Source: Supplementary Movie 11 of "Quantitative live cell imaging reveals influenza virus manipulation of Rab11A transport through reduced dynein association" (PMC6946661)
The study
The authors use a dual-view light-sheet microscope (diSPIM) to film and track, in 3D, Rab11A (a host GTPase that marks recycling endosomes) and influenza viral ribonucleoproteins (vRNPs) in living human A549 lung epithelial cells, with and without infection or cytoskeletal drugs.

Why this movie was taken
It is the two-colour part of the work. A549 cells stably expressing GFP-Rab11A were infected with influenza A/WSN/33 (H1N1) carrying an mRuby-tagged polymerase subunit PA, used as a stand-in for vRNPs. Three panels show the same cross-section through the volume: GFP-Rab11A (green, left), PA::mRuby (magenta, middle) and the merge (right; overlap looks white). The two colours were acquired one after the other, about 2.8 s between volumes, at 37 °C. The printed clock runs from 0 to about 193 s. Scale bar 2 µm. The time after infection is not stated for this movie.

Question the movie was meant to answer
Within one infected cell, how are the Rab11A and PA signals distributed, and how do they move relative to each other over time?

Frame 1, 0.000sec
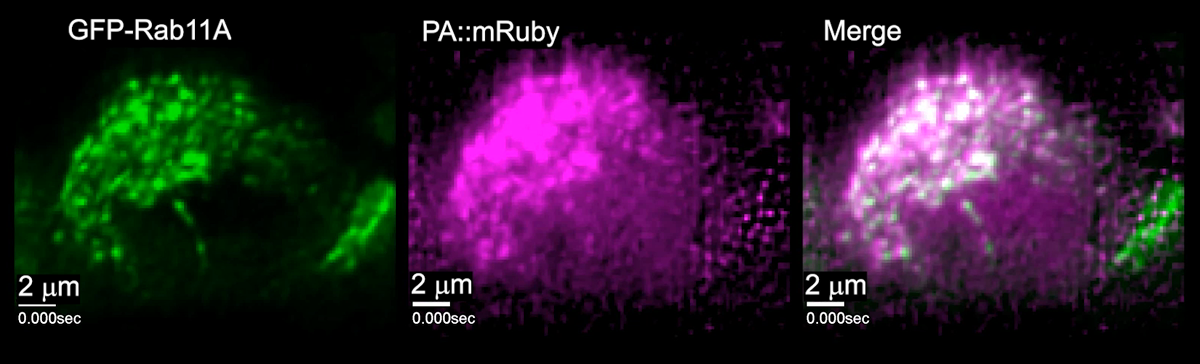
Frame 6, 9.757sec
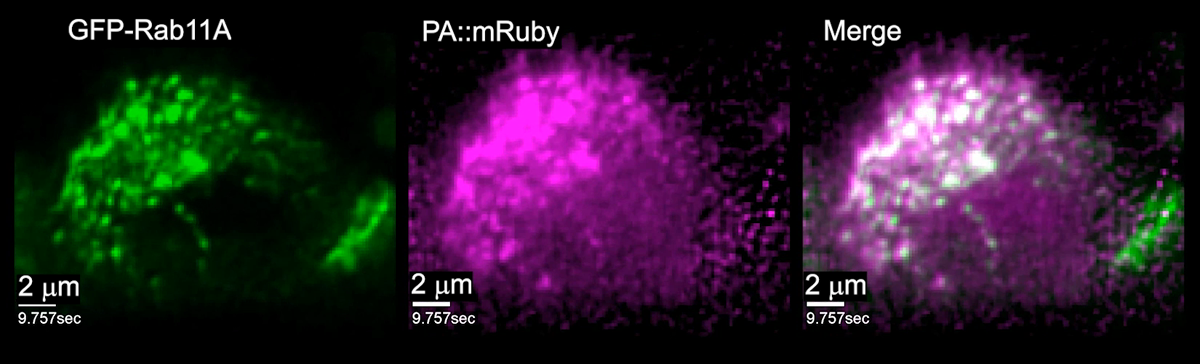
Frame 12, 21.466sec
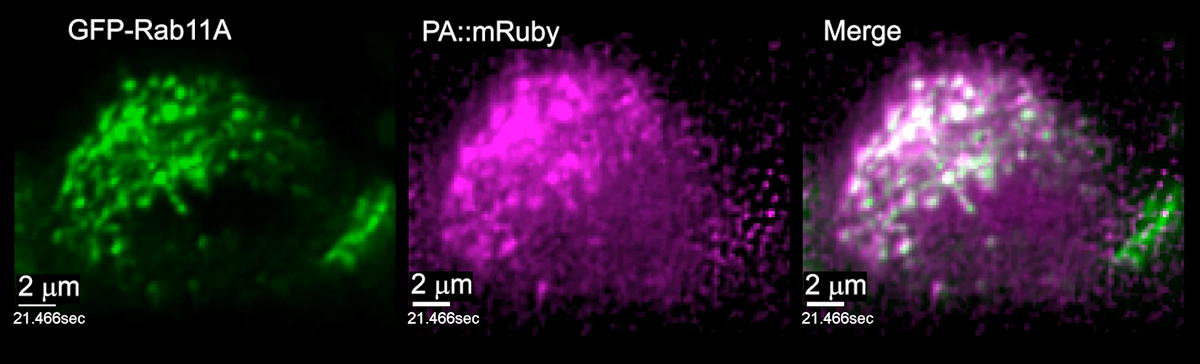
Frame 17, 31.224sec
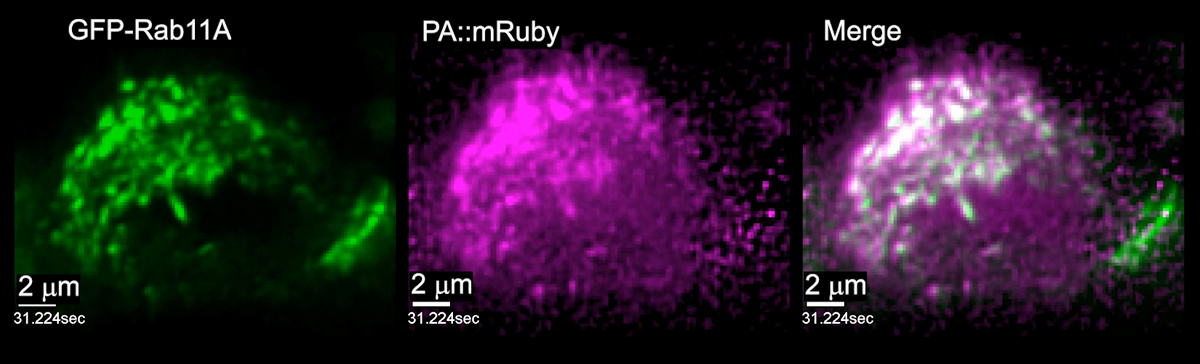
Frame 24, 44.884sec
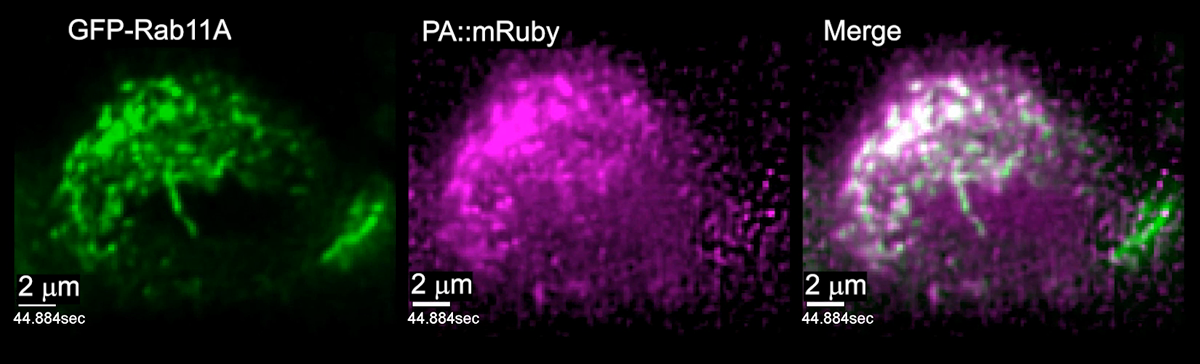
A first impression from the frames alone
Rab11A strands keep returning to nearly the same line over the nucleus. Seen: a Rab11A strand is present at the start, breaks up by about 21 s, and regrows as a rod rooted in the cap. It divides near 51 s and withdraws by about 68 s. A second tubule occupies nearly the same site from about 105 s. It extends, beads, joins an arch and is lost around 180 s, and a thin beaded strand lies along the line at about 183 s. PA matches several of these pieces but not the last thin strand. Inference: repeated use of one line suggests a long-lived guide, such as a stable microtubule, a groove in the nuclear envelope or an ER sheet edge, that extracts and recovers vRNP-bearing membrane. A static, partly unlabelled tubule that Rab11A repeatedly fills would look the same. The background does not predict a reused site.

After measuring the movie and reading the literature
Rab11A strand refills one path beside the nucleus
In one section of one influenza-infected cell, a thin Rab11A membrane strand beside the nucleus shrank away and about 30 seconds later refilled the same line, which fits ordinary traffic re-using a track, although the track itself was not imaged.

Rab11A marks recycling endosomes, which carry influenza ribonucleoproteins. The first reader saw Rab11A strands returning to one line near the nucleus. What decides the cause cannot be tested here: full volumes and markers for microtubules, ER and nuclear envelope are not available.

What is seen is narrower than claimed. In 1 section of 1 cell (70 distinct images), the middle of the line is filled until about 62 s, nearly empty from about 74 to 105 s, filled again until about 180 s, then dim. So 1 of 3 claimed returns follows a measured emptying. The early break-up at 21 s never emptied the middle, and the last strand is faint. The root mostly persists, so this is mainly one strand extending and retracting.

The upper strand stays on the same line to a median deviation of 0.06 um after drift correction, but lower down episodes differ by up to about 0.44 um. The rod grows about 1.3 um in 8 s and divides once, at frames 25-27. Pieces then move along the lower path, but the tracked bead loses signal, its position jumps and a second piece joins, so one continuous bead is not proven. PA follows Rab11A along the line. The last strand is PA-poor on six correlated samples, not PA-free.

The line lies on the border of the Rab11A-free void rather than plainly across it. It is not unique: a second site on the right border reaches 53% occupancy against 73-80% for the line, while most of the margin stays empty.

The best explanation, about 60%, is a lasting guide, probably a microtubule. That is inferred from the paper's finding that Rab11A motion is mainly microtubule-based. Slow tip speed, scatter lower down and the persistent root speak against a simple version. Confinement by nuclear shape, a static ER tubule (Rab11 is known on tubular ER in infected cells) and tilting through the section all remain open. Recovery of virus-bearing membrane is not shown.

Reused Rab11A tracks are ordinary. Two hand-picked bundles in Movie 2 carry many passages over 417 s; its infection status is not stated, and the other four opened movies cannot test the point. Figure 6 already pictures this strand as PA co-transport. Recycling-endosome tubules on microtubules and vRNPs moving on microtubules are established. What is left is one timed refilling of one line: a small new example of known behaviour.

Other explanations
1. Geometry alone: carriers squeezed along a nuclear border or cleft follow the same line (18%). For: line follows the void border. Against: most of the margin stays empty, with two preferred sites. Envelope marker missing.
2. A static, partly labelled tubule, including ER, refilled with Rab11A (10%). For: the root persists; infected A549 cells have Rab11 on tubular ER by EM. Against: pieces round up and move along the line. ER marker missing.
3. A fixed strand tilting through the section, or unrelated carriers at other depths (9%). For: only one section released; the bead loses signal and its track jumps; slow refilling at 105-125 s could be tilting in. Against: the pinch at frames 25-27 and tip growth. Full volumes missing.
4. Registration or deconvolution artefact (3%). For: a reviewer noted diagonally elongated foci in other movies. Against: the signal divides, disappears and is present in separately acquired PA.

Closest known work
Nearest: PMC6946661 (opened, source): same strand pictured in Fig. 6, reused tracks drawn in Movie 2. Left as new: only the timed emptying and refilling of this one line (1 event) and its place on the void border.
PMC9081326 (opened, review): KIF13A extends Rab11A-positive recycling-endosome tubules along microtubules from the perinuclear region; same shape and behaviour, no infection or nuclear-border site in the passages read.
PMC3120830 (opened): vRNP puncta run and pause in both directions on labelled microtubules; tracks imaged, but puncta, and no site reuse in the passages read.
PMC5680169 (opened): Rab11 and vRNPs on modified tubular ER by EM in infected A549; supports the static-tubule rival.
PMC10695400 (abstract only): ATG9A and release of recycling endosomes from microtubules in influenza infection.
PMC5362417 (abstract only): Rab7 late endosomes in nuclear-envelope invaginations; relevant to the cleft idea.

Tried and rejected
Bleaching or saturation of green: rejected. Drift creating the reuse: rejected after registration. Three independent returns: narrowed to one clear return. 'Over the nucleus': replaced by the border of the void, nuclear identity inferred. A unique site: rejected. A PA-free last strand: not proven. Position at y 230: not used. Drug movies as a test of this line: not usable. No shuffled null for chance reuse was run; the margin scan is the only comparison. Literature: 5 searches, so absence of an exact match is weak evidence.

